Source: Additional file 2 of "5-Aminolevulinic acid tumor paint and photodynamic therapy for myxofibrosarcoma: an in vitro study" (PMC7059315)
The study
The authors give 5-aminolevulinic acid (5-ALA) to cultured human myxofibrosarcoma cells (MUG-Myx1) and to normal human adipose-derived stromal (ADS) cells. Cells convert 5-ALA to protoporphyrin IX, a fluorescent photosensitizer. They test 5-ALA as a fluorescent tumor label and as a light-activated (photodynamic) treatment.

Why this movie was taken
It films the non-malignant ADS cells, as the comparison for a matching movie of the tumor cells. Live cells treated with 5-ALA (500 µg/mL; 3 h is stated for the tumor cells, and conditions here are called similar) are on a laser scanning confocal microscope, ×10 objective. Grey is bright field; red is emission at about 603–738 nm under the 405-nm laser, taken as the photosensitizer signal. The same laser is the treatment light. Single panel. The movie covers 20 min at 50× speed; the stated interval is 1 s, but the file has only about 400 distinct frames, so the true interval is unsure. Scale bar 50 µm.

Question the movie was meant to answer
Does the appearance of 5-ALA-treated ADS cells change during 20 min of 405-nm laser exposure, and if so, how, where and when?

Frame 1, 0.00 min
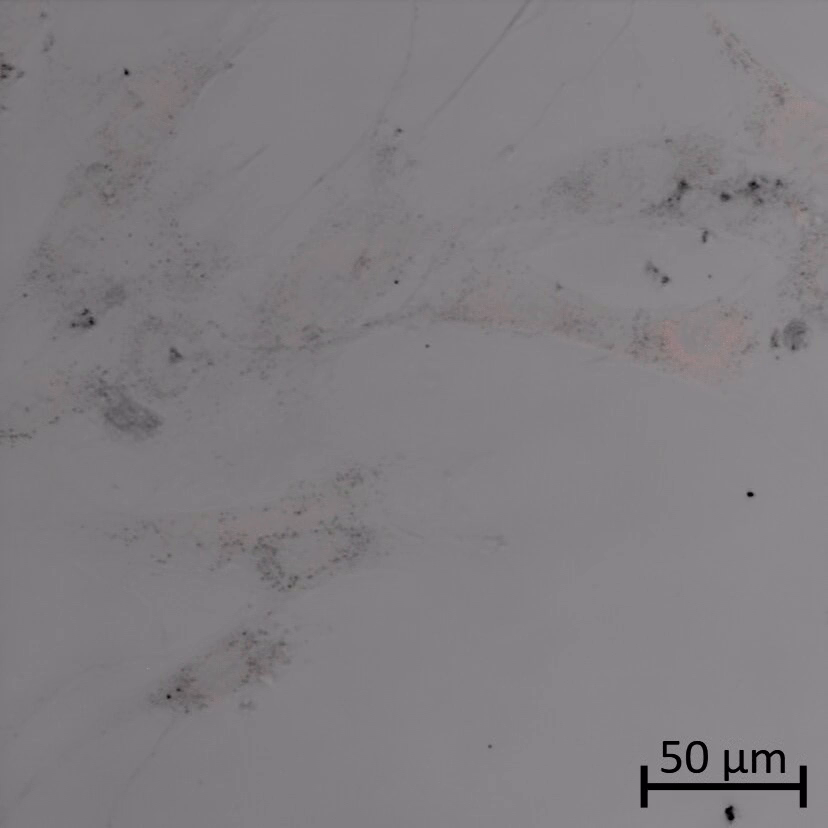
These are human adipose-derived stromal cells, flat, fibroblast-like cells that adhere to the dish and are thin enough to give little bright-field contrast except at their granules and edges. Supplied 5-ALA enters the heme pathway past its feedback-controlled first step, so protoporphyrin IX is made in mitochondria until ferrochelatase inserts iron and turns it into non-fluorescent heme. In other work, many tumor cells accumulate more of this intermediate than normal cells do. The 405-nm laser both excites the porphyrin and drives it to make singlet oxygen, which acts close to where it forms, damaging mitochondria and membranes and bleaching the porphyrin itself. The experiment asks whether these non-malignant cells hold enough photosensitizer to be harmed.

At the start the cells look intact: they are spread, with long thin processes, and no obvious rounding or blebbing. Dark granules, probably lipid droplets, lysosomes or other vesicles, crowd the cell bodies, in places ringing a clearer oval that is probably the nucleus. The photosensitizer-channel signal is faint and uneven, strongest in a few cell bodies and barely detectable in others, so porphyrin loading probably varies from cell to cell, although autofluorescence may contribute. Darker clumps among the cells may be debris or already unhealthy cells.

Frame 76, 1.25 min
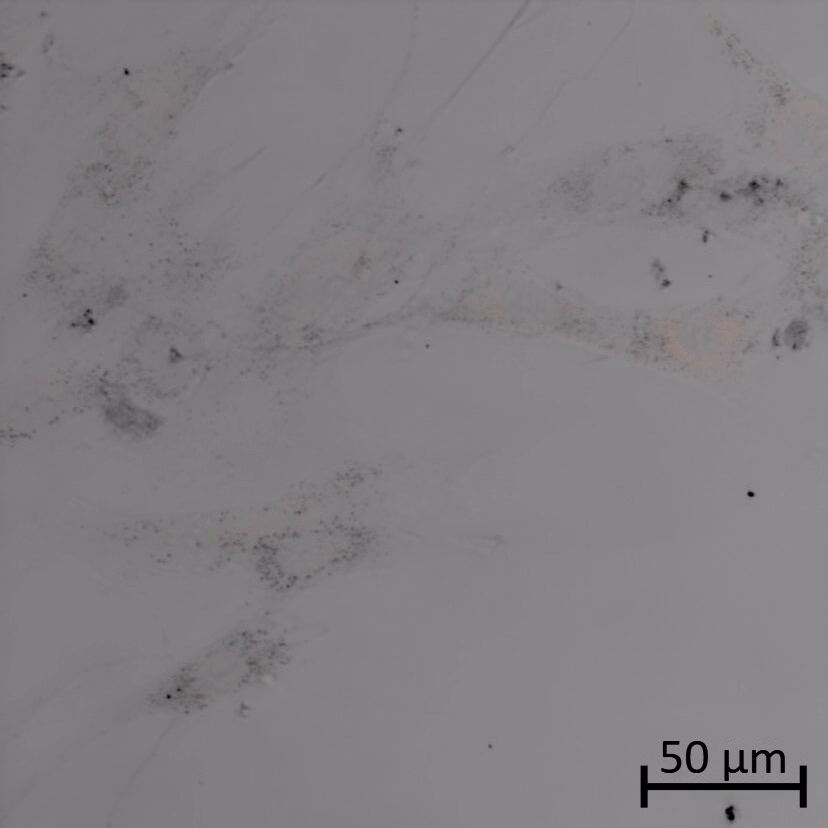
The cells are losing photosensitizer signal without visibly changing shape. The loss is gradual and uneven: by 1.25 min the brightest cell on the right keeps about four fifths of its starting signal, the cells on the left and the two granular cells below keep roughly 60–65%, and a faintly labelled cell in the middle of the group has lost more than half. The simplest reading is photobleaching, in which the excited porphyrin is oxidized by the singlet oxygen it generates. If so, some photodynamic chemistry is probably already under way, although bleaching autofluorescence could contribute. Granules and fixed specks on the dish stay equally sharp, so focus drift is an unlikely cause.

In that brightest cell the signal surrounds a clearer oval, probably the nucleus, which fits porphyrin held in mitochondria and other cytoplasmic membranes. Processes remain extended and granules keep their places, with no blebbing, swelling or retraction. Any oxidative damage so far has not visibly disturbed adhesion or cell shape, but injury can lag behind the light dose.

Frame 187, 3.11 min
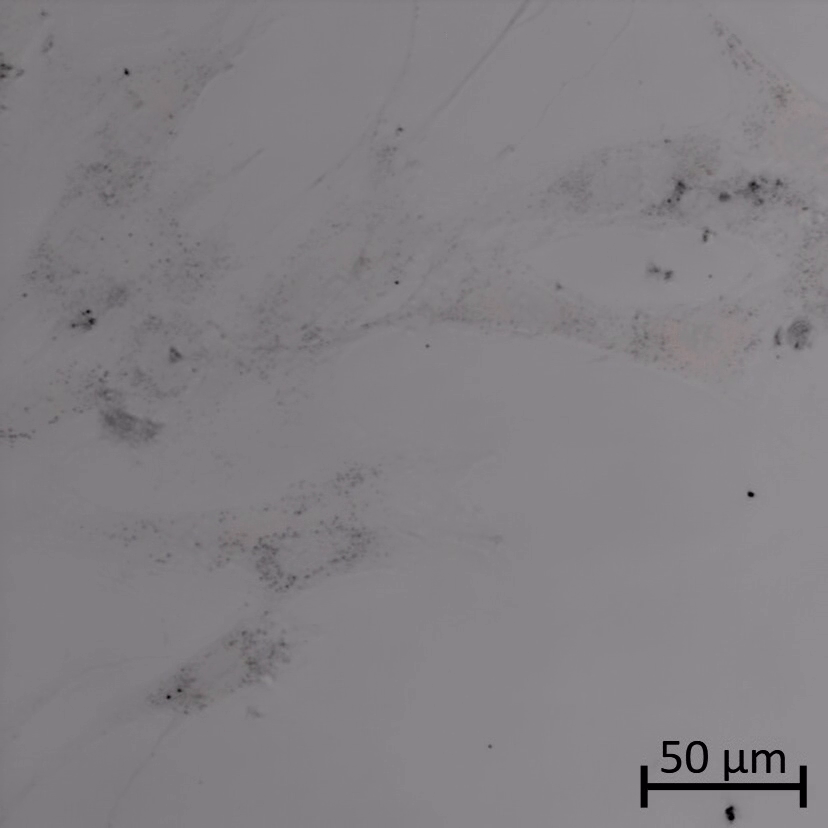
The cells keep losing photosensitizer signal while holding their shape, as expected if the remaining porphyrin is still bleaching under the laser. The loss is gradual, with no sudden drop. By 3.11 min the brightest cell and its neighbour at the edge keep about 45–50% of their starting signal. The cells on the left and the two granular cells below are down to between about 10 and 30%. Cells that began with more porphyrin stay detectable longer.

In the brightest cell the fading signal still forms a ring around the clearer oval, probably the nucleus. The porphyrin therefore dims where it sits, in the cytoplasm, and there is no sign that it has leaked from damaged membranes and spread through the cell.

The cells still show no swelling or blebbing, and long processes stay extended. The one hint of motion is in the granular cell across the gap from the brightest cell, where a dark granule cluster has crept a little under 1 µm toward the clearer cell centre. Adhesion and overall organization have survived about three minutes of exposure, although biochemical injury without a shape change remains possible.

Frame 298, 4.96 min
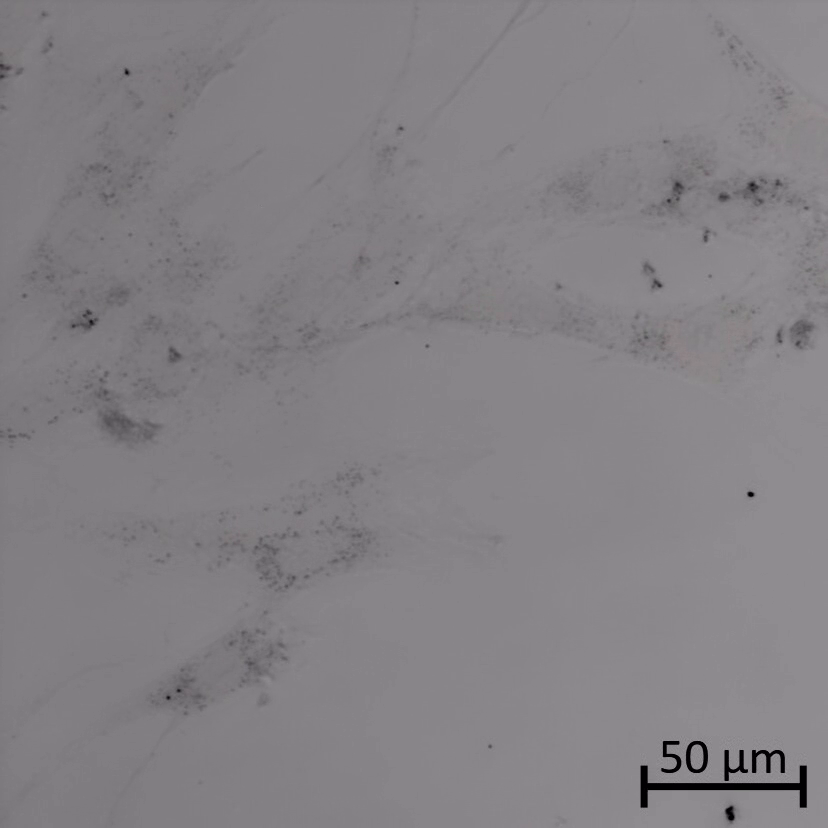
Most of the stromal cells have now lost their detectable photosensitizer signal while staying spread and attached. The cells on the left and the two granular cells below keep less than about 5% of their starting signal. The brightest cell and its neighbour at the edge still hold about a fifth to a quarter. With less porphyrin left to absorb the light, singlet oxygen production is probably falling too, though the remaining porphyrin, including any below detection, could still act.

In the brightest cell, the residual ring still surrounds a clearer oval with darker marks inside, probably the nucleus and nucleoli. The oval itself is no more distinct than before.

The first slow rearrangement is becoming measurable. In the granular cell across the gap, a dark granule cluster has now moved about 1.6 µm toward the cell centre since the start, while isolated specks on the dish have not moved, so stage drift is excluded. The outer border of the granule cluster in the lowest cell has only just begun to move inward. This could be ordinary organelle transport or the beginning of contraction. There is no blebbing. Loose material also moves: the dark clump in the gap between cells turns, probably as debris, and the clump below the left-hand cells is now a crescent.

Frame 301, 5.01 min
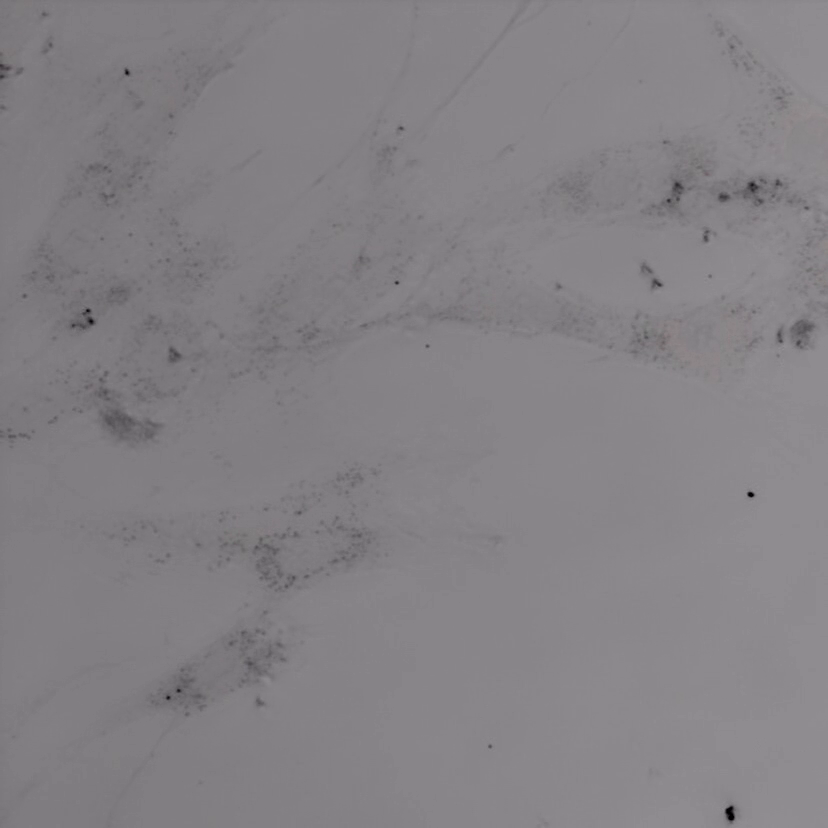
The stromal cells did not visibly change over these roughly three seconds, which is too short to judge a slow injury response. Processes stay extended, and granules keep their arrangement around the clear, probably nuclear, areas. The weak photosensitizer signal persists in the initially brightest cell and its neighbour at the edge, with no further loss beyond frame-to-frame flicker. The cells therefore show no abrupt membrane failure, such as sudden swelling, blebbing or detachment, as their detectable porphyrin nears exhaustion. This says nothing about slower or invisible oxidative damage. The largest difference in the image is the scale-bar overlay disappearing, which has no biological meaning.

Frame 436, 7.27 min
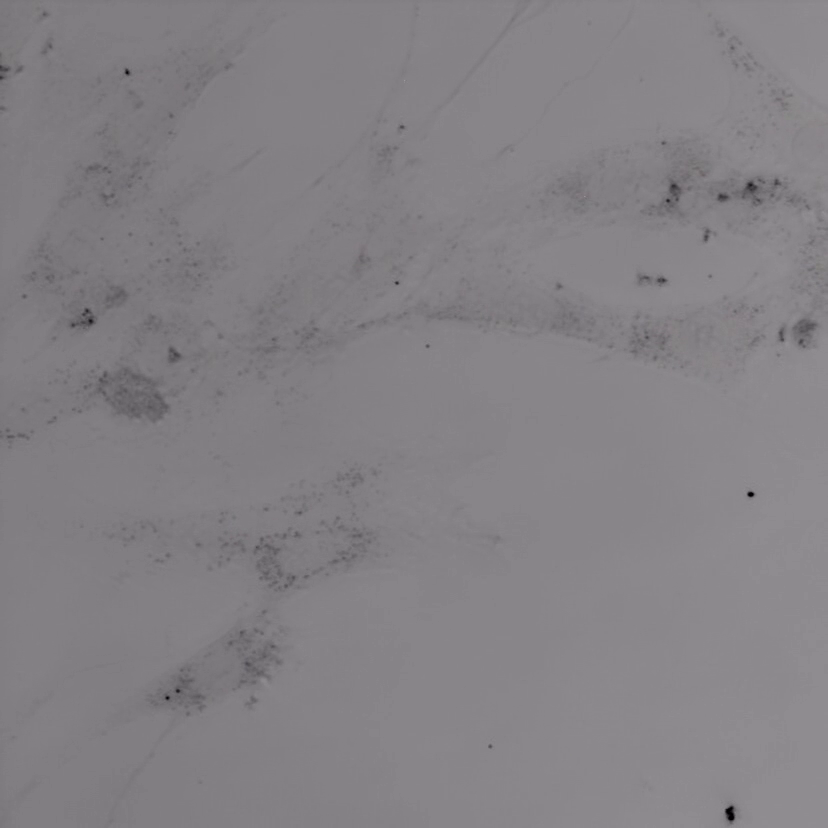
Two of the stromal cells are slowly drawing their granules inward while the last photosensitizer signal fades. In the lowest cell, the outer border of the granule cluster moves about 1.5–2 µm toward the cell centre over these two minutes, and in the granular cell across the gap a dark cluster moves another 1.2 µm the same way. Isolated specks on the dish stay fixed. This is the pattern expected if thin cytoplasm is beginning to contract or withdraw, perhaps in response to oxidative stress, though ordinary motility could also do it. A faint rounded outline, about 5 µm across, is also visible beside the fine processes of the upper granular cell; it may be a small bleb, a fold or debris.

The brightest cell keeps about 4% of its starting signal and its neighbour at the edge about 9%, so bleaching is nearing its end and singlet oxygen production has probably become small. The probable nucleus of the brightest cell begins to stand out while fixed specks stay equally sharp, so focus drift is an unlikely cause; the cytoplasm or nucleus may be changing.

The one abrupt event is in the dark granular clump at the lower edge of the left-hand cells. It holds a crescent shape until about 6.1–6.2 min, opens into a broader oval by about 6.5 min, and then stays put. A loose aggregate or dead-cell remnant tipping to show its flat face would fit, though sudden swelling of a damaged cell cannot be excluded. The clump between the right-hand cells also turns again, supporting its reading as loose debris.

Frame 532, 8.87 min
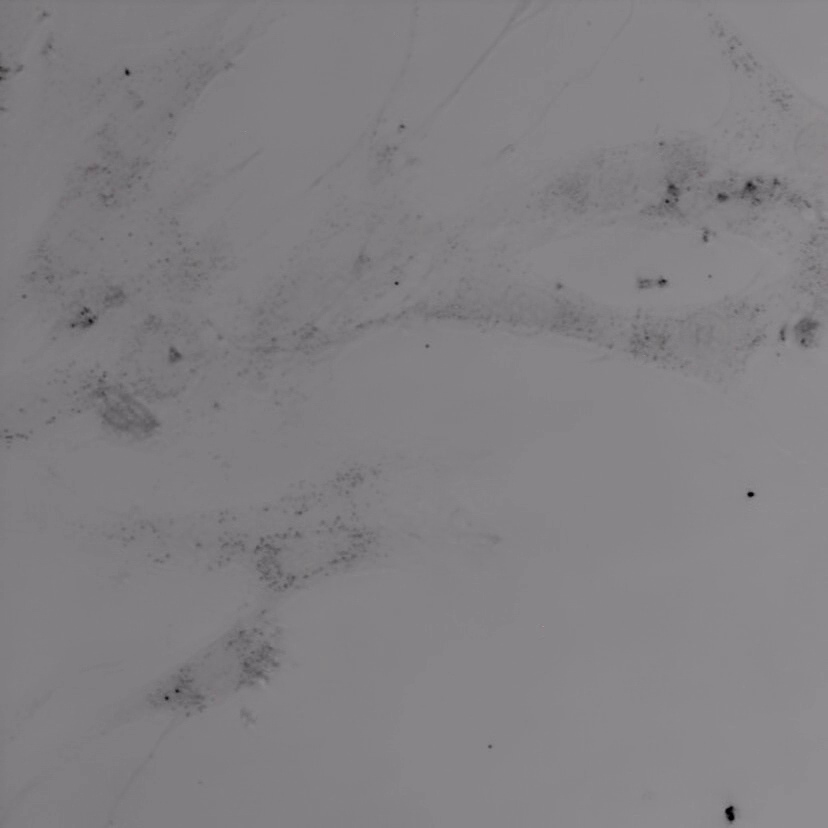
The slow inward movement of granules continues, now with the photosensitizer essentially exhausted: the brightest cell and its neighbour at the edge are at about 1–2% of their starting signal. In the lowest cell and in the granular cell across the gap, granule clusters each move roughly another 0.6 µm toward the cell centre, and the tip of the fine process on one side of the upper granular cell pulls back by about as much. The cells have not rounded up or detached. If this is a response to photodynamic damage, it is outlasting most of the porphyrin that caused it, but continued 405-nm light or normal motility could also contribute.

The probable nucleus of the brightest cell becomes clearer again, with fixed specks equally sharp, which is hard to explain by a focus shift.

Loosely held material moves more. The granular clump below the left-hand cells, steady after its earlier tipping, slides slowly away from them and becomes narrower and more streaked. Slow tilting of an aggregate or dead-cell remnant fits better than continued swelling, though a dying cell cannot be excluded. A small fragment beside the lowest cell shifts outward by about 5 µm, mostly around 7.5–7.9 min, while the cell's granules move inward; it was already separate and is probably debris rather than a shed bleb.

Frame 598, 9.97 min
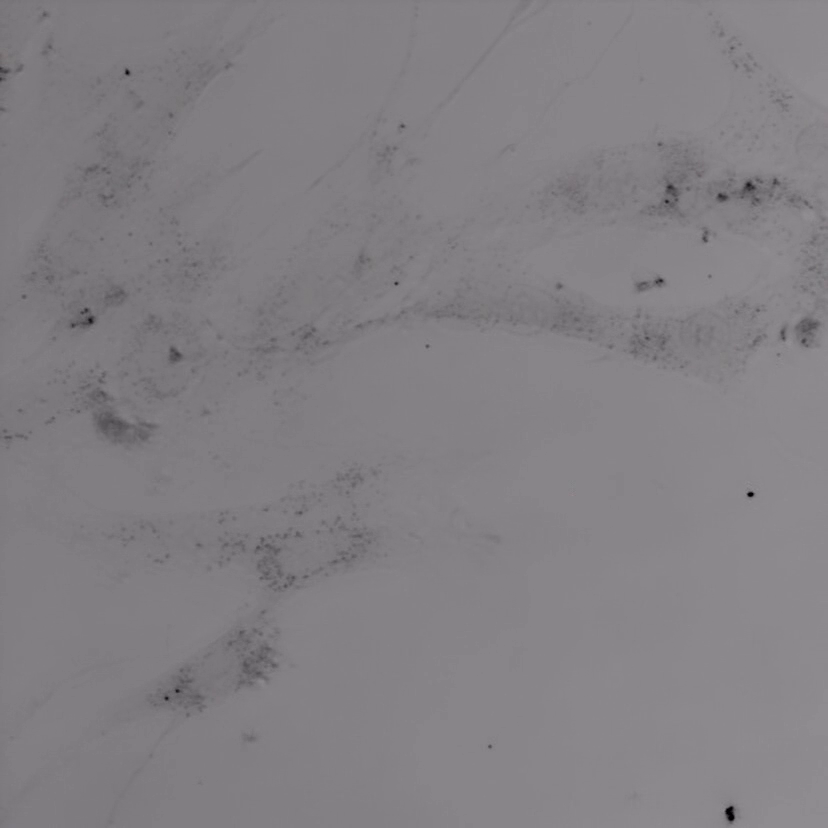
The stromal cells remain attached after about ten minutes of exposure, with no recovery of photosensitizer signal, but a few are no longer arranged as they were. Granule clusters in the lowest cell and in the granular cell across the gap each creep another 0.3–0.4 µm in this interval and now lie about 3.5–4 µm closer to their cell centres than at the start. Most other cells keep their granules within about 1–2 µm. So the response, if it is one, is local and uneven. A gentle pull by the actomyosin cortex, or withdrawal of thin cell margins, would fit; mitochondrial function and membrane leakiness are not measured here.

The probable nucleus of the brightest cell again gains contrast without a change in the sharpness of fixed specks. Thinning or clearing of the cytoplasm over it, or a change in the nucleus itself, are both possible.

The granular clump below the left-hand cells gradually narrows from a broad oval back to a crescent, exposing a paler gap on the side facing the cells. This reversal strengthens the reading of a loose aggregate or dead-cell remnant tilting, and weakens that of a swelling, dying cell. The fragment beside the lowest cell drifts about 6 µm farther off, and the clump between the right-hand cells rotates again. Fluid motion or Brownian motion probably moves this loosely held material.

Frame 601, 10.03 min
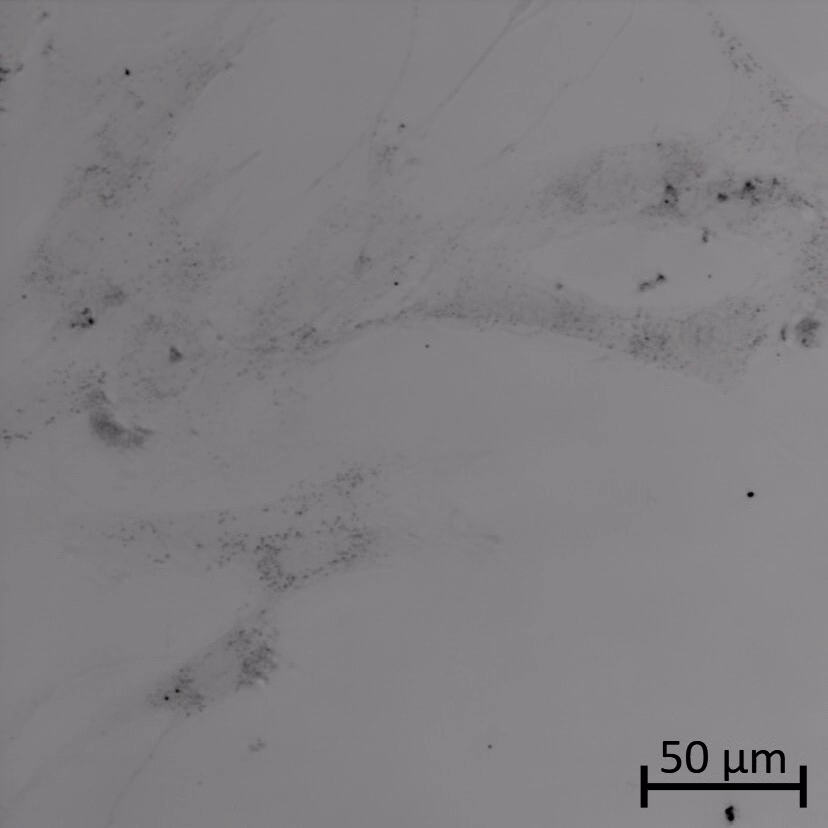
The stromal cells show no visible change across this nominal four seconds. Granules still frame the clear, probably nuclear, areas, processes keep their length, and no photosensitizer signal returns. The cells therefore show no sudden swelling, blebbing or detachment, though an interval this short cannot test a slow injury response.

Only the loosely held material shifts, and all of it between the same two frames. The granular clump below the left-hand cells becomes a sharper crescent, the clump between the right-hand cells turns, and the fragment beside the lowest cell moves slightly farther off. Because the scale bar reappears at that same step, a join between recordings is possible, so more time may have passed than the labels state and the speed of these movements should not be trusted. If so, the cells' unchanged outlines beside the displaced debris span that unseen gap too, still favouring passive drift over cell contraction.

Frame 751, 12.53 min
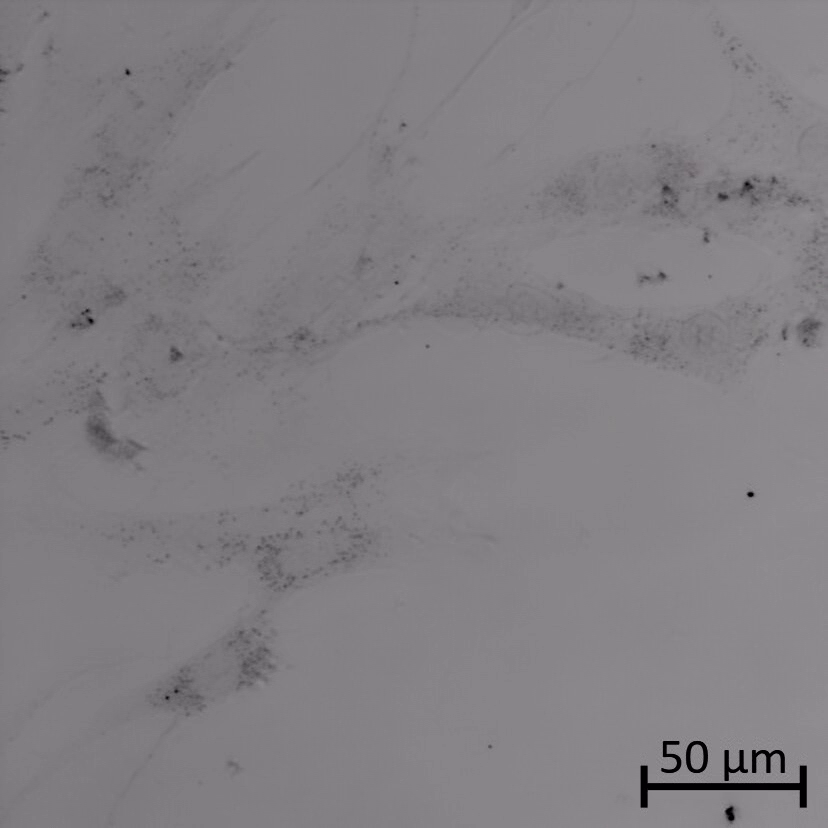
The granular cell across the gap is now clearly rearranging. Over these two and a half minutes its dark granule cluster moves another 1.2 µm toward the cell centre, and a dark spot riding along its outer margin slides about 2 µm the same way. Granules in its body look denser, and a probable nuclear outline begins to appear between them. This looks like a thin, spread cell becoming thicker and more compact, as contraction or loss of tension at its edge would produce. The border of the granules in the lowest cell moves in by about 0.6 µm, and the tip of the fine process on one side of the upper granular cell withdraws by about 1 µm. No photosensitizer signal returns, so any new porphyrin synthesis is too slow to outpace bleaching, or too weak to detect.

The probable nucleus of the long brightest cell becomes slightly clearer, as does the edge of its process toward the left-hand cells. Fixed specks stay equally sharp, so real change in the cell is more likely than a focus shift.

The crescent-shaped clump below the left-hand cells gradually narrows and its tail swings away from them, while the fragment beside the lowest cell drifts on. Both still behave like passively moving debris.

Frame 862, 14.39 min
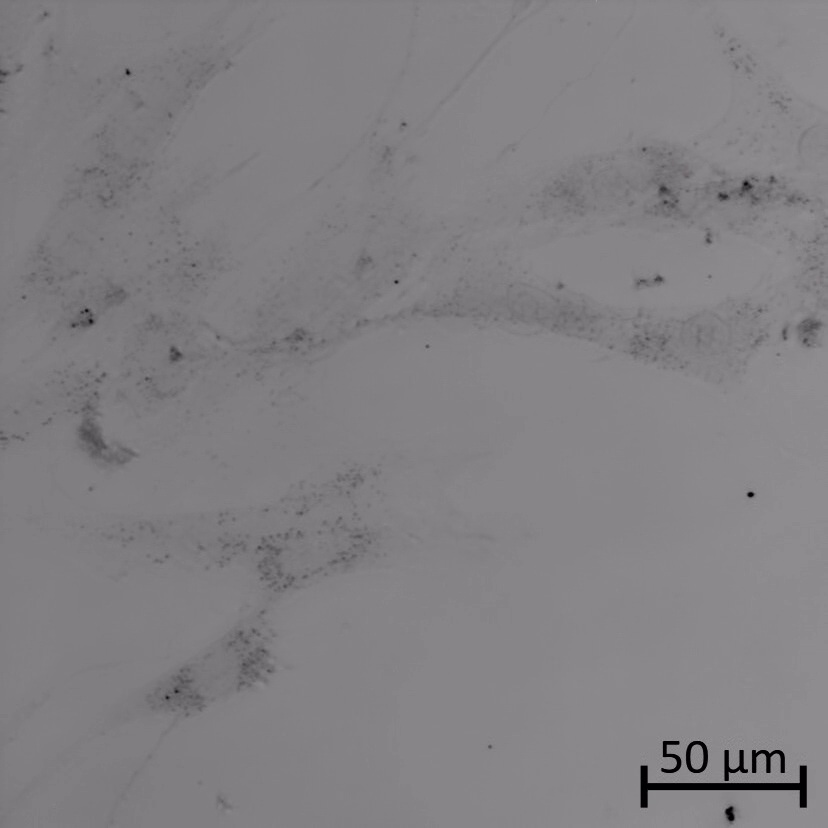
The granular cell across the gap keeps drawing together, and it is separating from the clumps beside it. Its granule cluster moves nearly 1 µm toward the cell centre, the dark spot on its margin moves almost 3 µm the same way, and a thin beaded strand is now plain across the widening space between the cluster and a neighbouring dark clump that stays put. A strand like this probably is a retraction fibre, left where membrane remains anchored as the cell pulls back. Its nuclear outline and that of the brightest cell are clearer. Isolated specks keep their contrast, so a focus shift is unlikely to explain this.

The fine process on one side of the upper granular cell shortens by about 1.5 µm. A narrow clear slit also follows the margin of the cell at the upper left, as if its body is pulling in from an outer rim. The lowest cell pauses, with its granules holding place. No photosensitizer signal returns, and none of the cells has rounded up or detached, so the changes are partial and slow.

The loose material keeps moving. A small particle leaves the tail of the granular clump below the left-hand cells, moving fastest around 13.2–13.7 min and then slowing. Because the clump creeps in broadly the same direction, weak fluid flow probably carries both, and the particle looks like shed debris rather than a living cell blebbing.

